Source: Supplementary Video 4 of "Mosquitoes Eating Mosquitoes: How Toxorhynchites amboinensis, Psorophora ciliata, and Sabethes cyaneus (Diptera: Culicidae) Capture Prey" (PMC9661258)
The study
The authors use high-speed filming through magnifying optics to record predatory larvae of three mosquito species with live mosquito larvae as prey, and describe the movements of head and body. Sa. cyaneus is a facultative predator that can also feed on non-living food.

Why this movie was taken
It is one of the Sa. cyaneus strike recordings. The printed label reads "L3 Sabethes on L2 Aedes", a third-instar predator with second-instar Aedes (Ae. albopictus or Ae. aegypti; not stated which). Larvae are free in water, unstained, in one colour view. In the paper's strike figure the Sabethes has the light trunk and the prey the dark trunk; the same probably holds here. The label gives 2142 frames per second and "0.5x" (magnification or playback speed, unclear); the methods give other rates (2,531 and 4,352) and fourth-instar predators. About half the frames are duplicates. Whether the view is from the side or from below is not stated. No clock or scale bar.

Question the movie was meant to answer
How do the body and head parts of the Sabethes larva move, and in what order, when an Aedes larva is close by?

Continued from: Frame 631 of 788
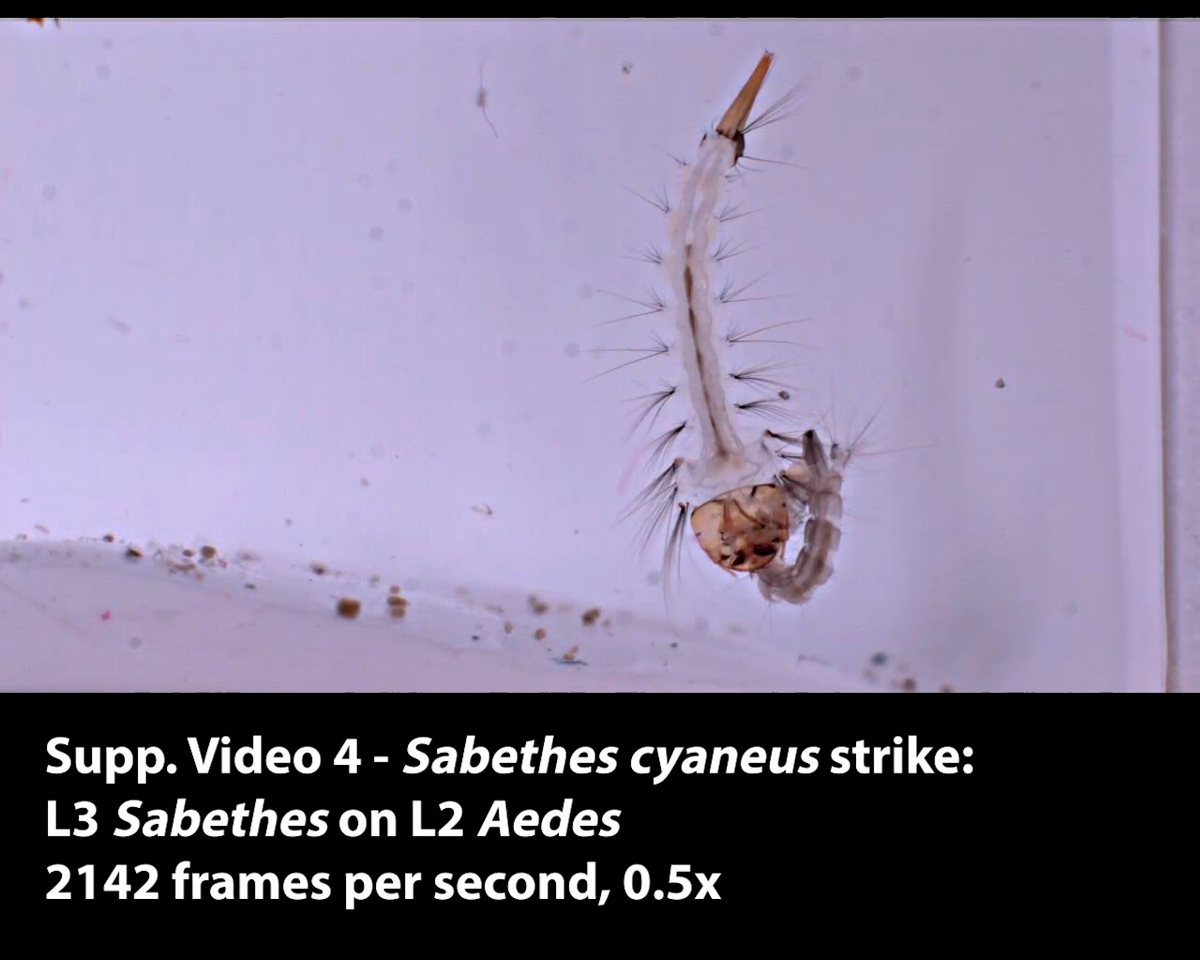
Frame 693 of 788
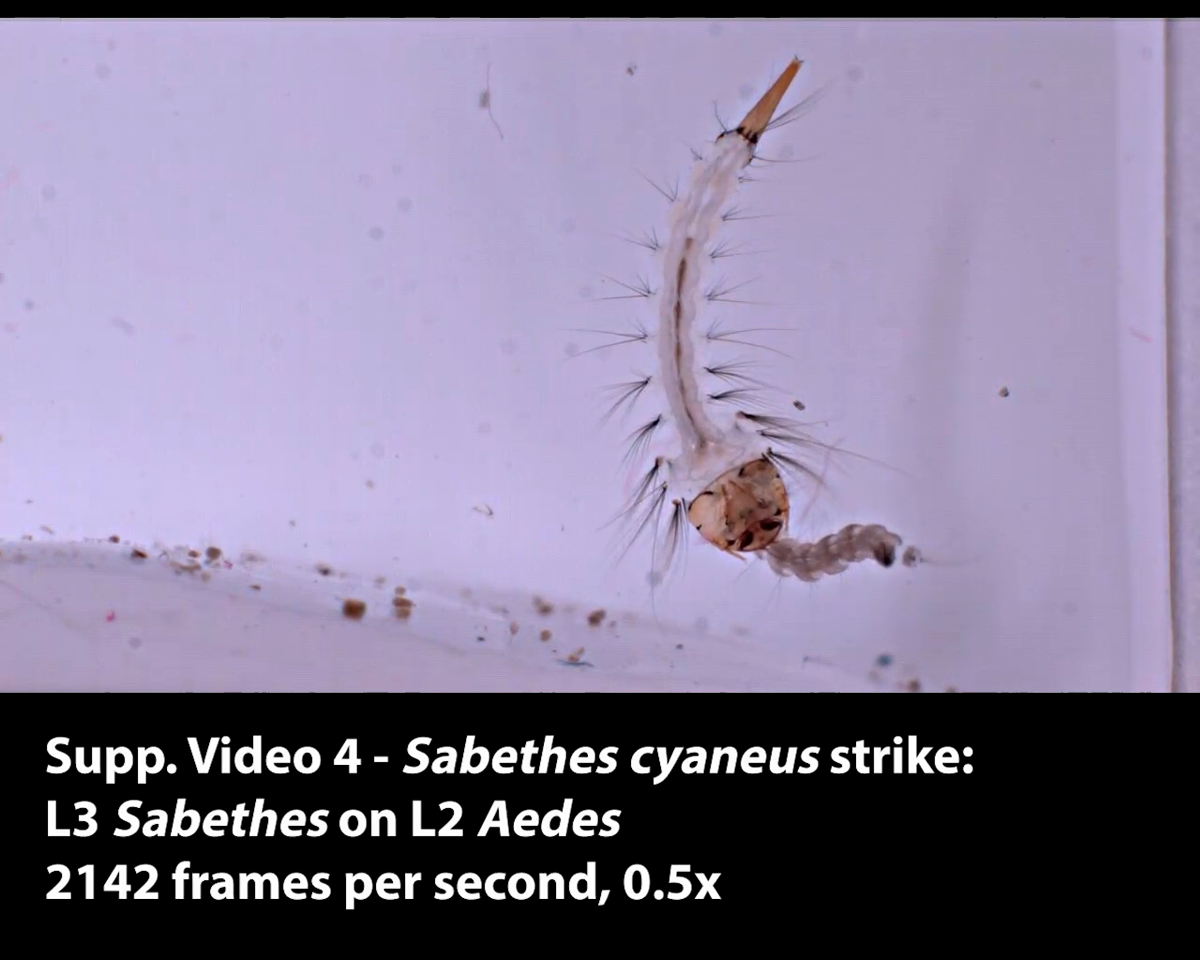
The Sabethes keeps its jaw hold while the Aedes uncurls, so the prey is still bending but not escaping. The prey's abdomen moves little in the first third of the interval, then its tail sweeps outward through more than a right angle, until the abdomen arches away from the predator. Muscles on the outer side of the old curl probably shorten as the inner ones relax, with recoil helping. The abdomen looks bunched at the end, through contraction or tilting.

As the tail swings out, the prey's head appears beside the predator's head capsule and then slips behind it. This suggests that the body is pivoting around the grip, and it is not evidence of swallowing. The jaw tips and any wound remain hidden.

The Sabethes has stopped straightening. Its trunk bends slightly more, its siphon tilts toward the prey side, and its head turns toward the catch. Mild renewed inner-side contraction or reaction to the prey's stroke could cause this. Allowing for repeats, this takes about 14 milliseconds at the printed rate.

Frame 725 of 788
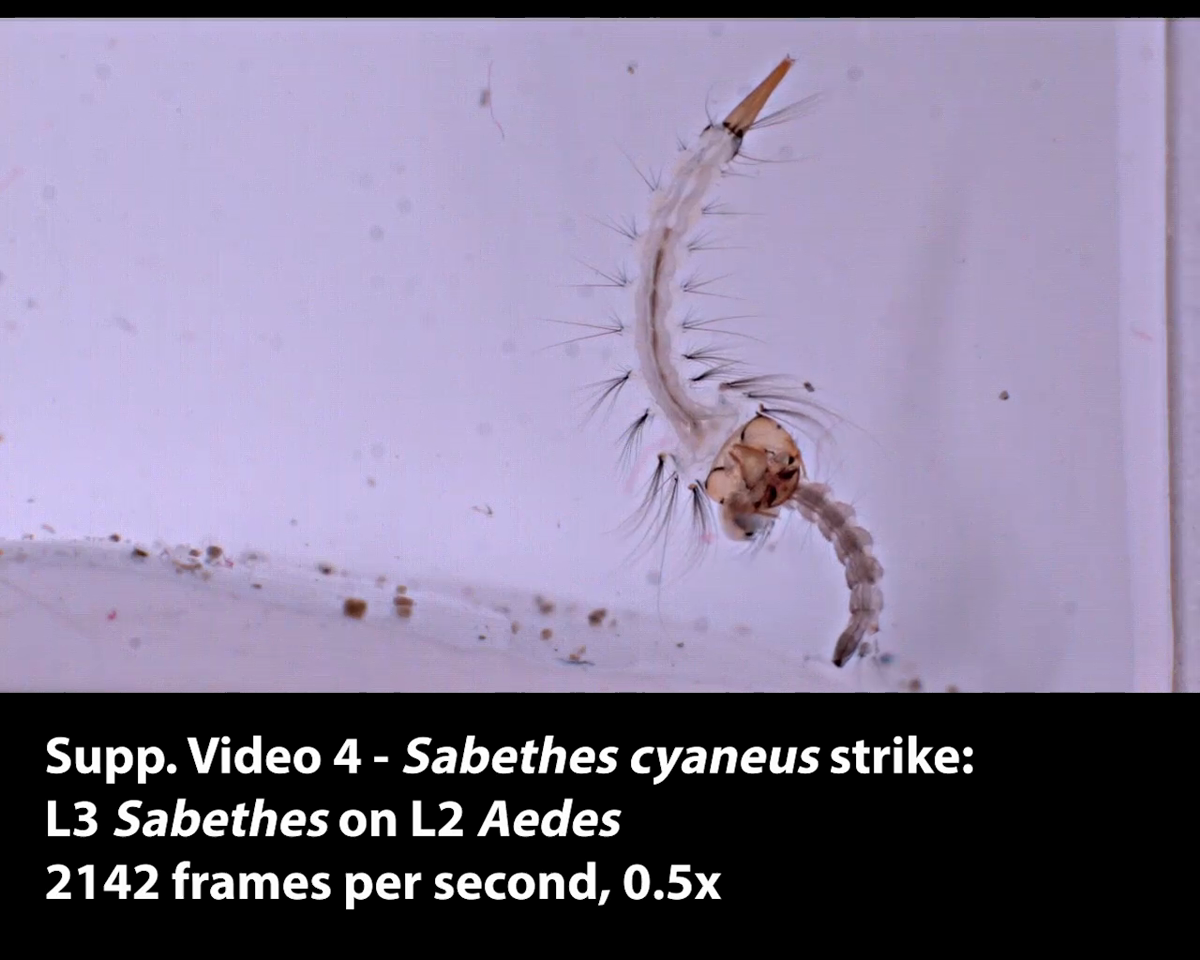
The Sabethes keeps its jaw hold and turns its head further toward the catch, while the Aedes carries the uncurling through into a bend the other way. The prey's tail swings on in the same direction, from pointing sideways to pointing away from the predator's siphon, and its bunched abdomen opens into a long row of distinct segments. Its longitudinal muscles are probably shortening along the newly concave side as those opposite relax. The bunching was therefore temporary, from contraction or tilting.

Late in the interval the prey's head emerges on the far side of the predator's head, opposite the abdomen. This again shows concealment, not swallowing, and fits a body held crosswise near its front. The prey's stroke and the predator's turning head could both expose it.

The Sabethes trunk bows more and its front flexes at the thorax, which supports mild renewed inner-side contraction, though reaction to the prey's swing may add to it. Allowing for repeats, this takes about 7 milliseconds at the printed rate.

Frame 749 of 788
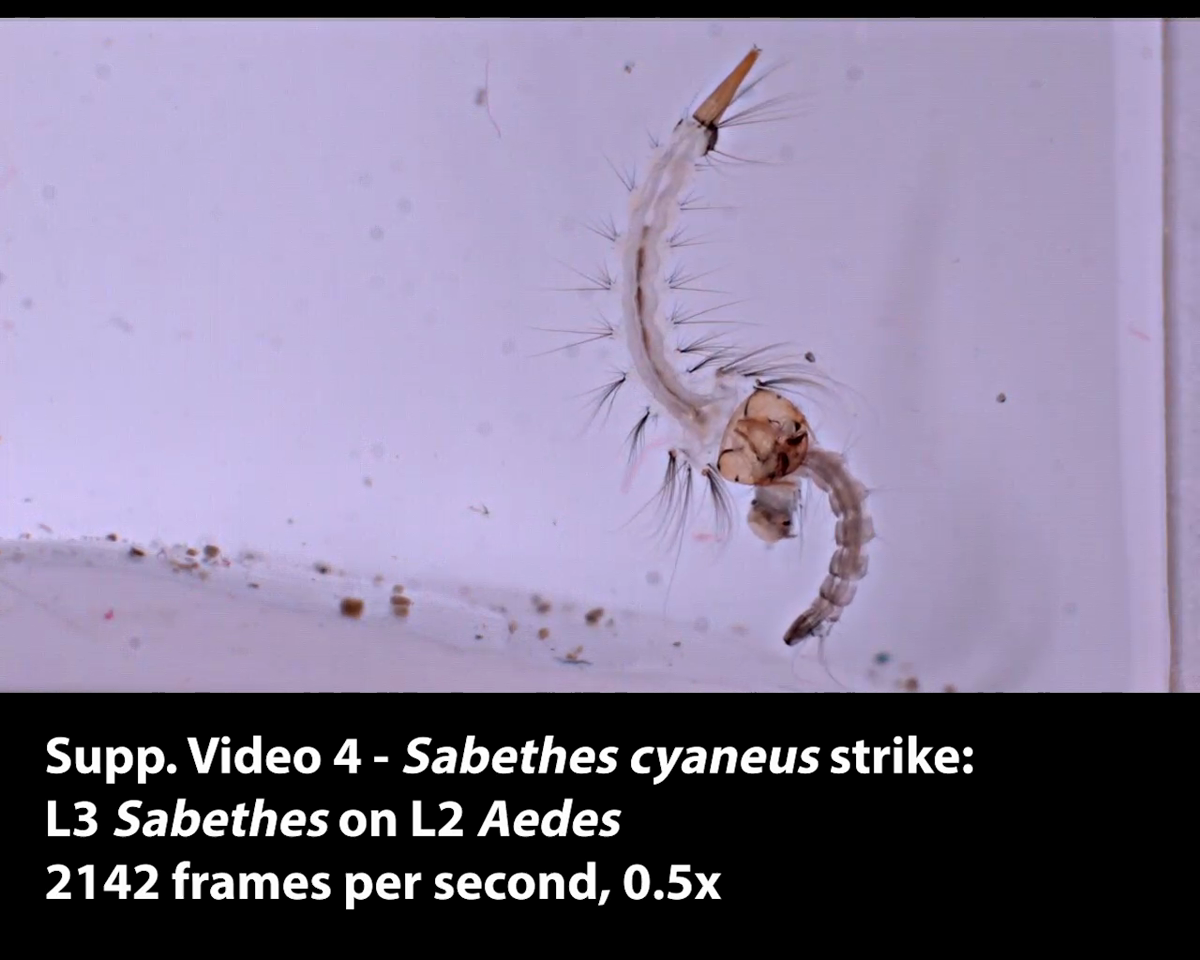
The Sabethes keeps its jaw hold and draws its head slightly nearer its tail, while the Aedes carries its stroke further but still does not pull free. The predator's trunk stays bowed and its head-to-tail gap shrinks by only about 5 percent, with hardly any siphon tilt. This fits mild continued shortening of inner-side longitudinal muscles, mainly toward the front, though a change this small could also come from the prey's swing.

The Aedes sweeps its tail steadily inward until its abdomen arches round toward its own head, probably by contraction along the concave side. Its head now stands clear of the predator's head, with part of the front body exposed between them. Much of that separation comes from the predator's head moving away, so it need not mean slipping. With head and abdomen leaving the mouth region on separate sides, the grip near the thorax or front abdomen is better supported, but jaw tips and any wound remain hidden. Allowing for repeats, this takes about 6 milliseconds at the printed rate.

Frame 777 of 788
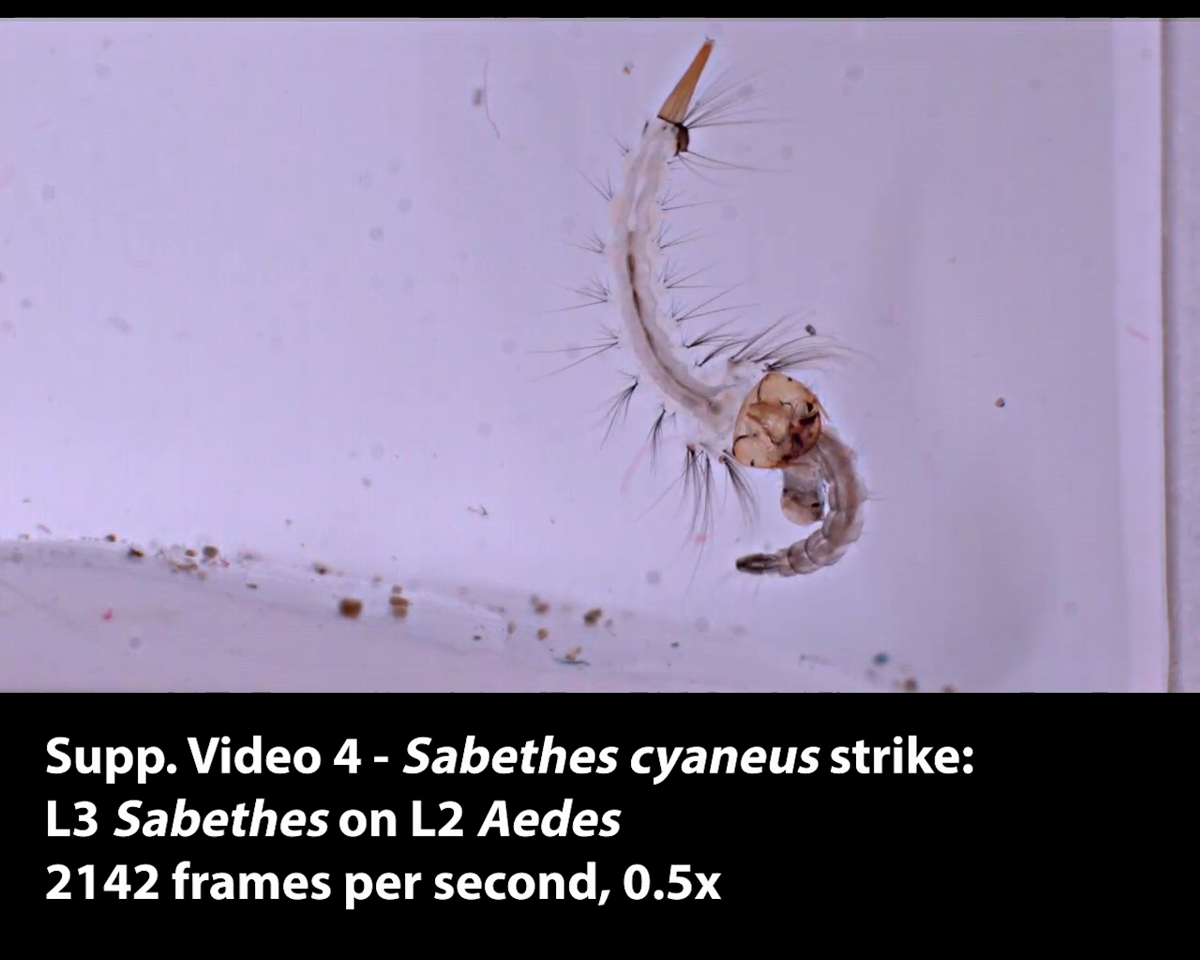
The Sabethes keeps its jaw hold while the Aedes tightens its bend, so the prey still struggles without separating from the mouth. The prey's tail sweeps steadily through roughly 50 degrees, turning its abdomen into a hook around its own head, which comes to lie against or behind the curved trunk. Its inner-side longitudinal muscles probably drive this, although a slight roll could make the hook look tighter.

The predator's curl no longer tightens. Its head-to-tail gap hardly changes, and trunk and siphon rotate together by about 10 degrees, opposite to the prey's tail. This looks less like new bending than a turn of the whole body, probably partly a reaction to the prey's stroke passed through the grip, with drag and the predator's own effort possible contributors. It therefore suggests that the earlier renewed contraction has levelled off. No wound or swallowing is visible. Allowing for repeats, this takes about 6 to 7 milliseconds at the printed rate.

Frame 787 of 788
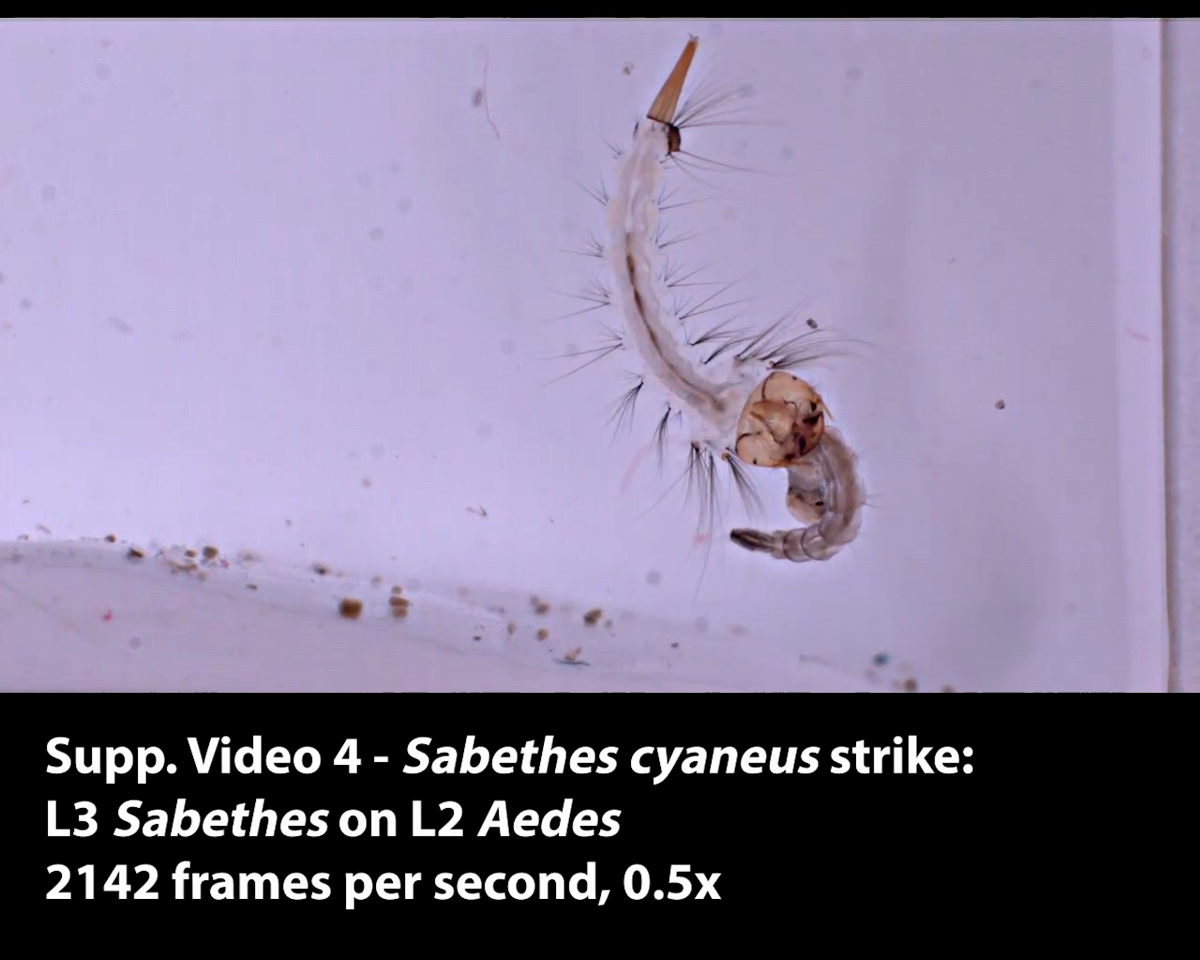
The Sabethes still holds the Aedes at its mouth, and the recording ends with the prey alive enough to bend but not free. The prey's tail swings another 20 degrees or so toward the predator, closing its hook until the hind abdomen partly covers its own head. Continued shortening of the inner-side longitudinal muscles probably drives this. The predator's trunk and siphon turn about 5 degrees the opposite way with little change in curl, which again fits a reaction to the prey's stroke passed through the grip. At the printed rate, allowing for repeats, this takes about 2 milliseconds.

Taken together, the movie supports an ordered strike: the head turns slowly and the hooked maxillae, as best identified, spread; the siphon then sweeps across the prey while the trunk curls; the head closes in; the ring restrains the prey briefly; and the mouthparts hold alone while the trunk reopens. Maxillary hooks seen against the prey during and after reopening support that grip. Their closing stroke, any mandible bite or wound, and the eventual feeding outcome remain unseen.

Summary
Sabethes, a limbless larva, catches prey by bending its fluid-filled trunk, probably with longitudinal muscles on the prey's side, and grasping with its mouthparts. Times assume the printed rate and paired duplicate frames, so they are approximate. For about 33 ms the predator stays nearly straight while an Aedes moves beside its abdomen. Then its head turns slowly toward the prey, and by 43 ms (frame 187) a pair of hooks, probably the maxillae, stands spread beside the antennae. The fast curl starts at about 44 ms (frames 187 to 189). By 48 ms (frame 205) the siphon has swept across the prey, and by about 52 ms the head has closed the ring, within about 8 ms of the fast start. The ring holds until about 55 ms (frame 237), then loosens. The siphon comes clear at about 75 ms, yet the Aedes stays at the mouth, where a maxillary hook curves onto it from about 64 to 80 ms (frames 273 to 343). Over the next 100 ms the Aedes bends repeatedly without escaping. The predator straightens until about 135 ms, then bends mildly again from about 157 ms. At 184 ms the prey is still held and moving.

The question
The movie answers most of the question. The order is: slow head turn (from about frame 143), spreading of the prey-side maxilla (161 to 187), fast siphon sweep with the head following (from 187), head closure onto the prey (205 to 221), ring restraint, then reopening with the prey at the mouth (277 to 397). The maxillae appear to stay spread through the swing until the prey's trunk crosses the mouth (about 51 ms). Their closing is then covered, so it can only be placed between about 51 and 64 ms. Any mandible bite, wound or brush movement is not resolved. The maxillae are identified by shape and position, and slight head roll may exaggerate their spreading. This is one strike, but another Sabethes recording from the study also shows hooked mouthparts opening before the trunk bends.

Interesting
First, the head prepares before the body strikes. The hooks are spread about when or before the fast curl begins, and the slow head turn starts as the Aedes draws its siphon off the predator's abdominal setae. Touch or water flow may be the trigger, but coincidence is possible, so confidence is fair for the order and low for the cue. Moving a fine probe or water jet near intact and trimmed setae would test it.

Second, restraint passes from siphon to opposed maxillae. The siphon sweeps the prey, but the head covers about twice the distance during closure, so the tail may chiefly block or hook the prey while the head arrives. I am fairly confident of the handover, less so of the bracing. Synchronised side and ventral views would time maxillary closure against siphon release, and shortening the siphon, with sham-treated controls, would test its need.

Third, the prey keeps bending for about 100 ms while apparently gripped near the thorax or front abdomen. The grip therefore causes no rapid paralysis, and a front grip may limit the prey's leverage. Confidence is high for the bending, moderate for the site and low for the benefit. Comparing grip sites, escape rates and later wounds across many strikes would test this.

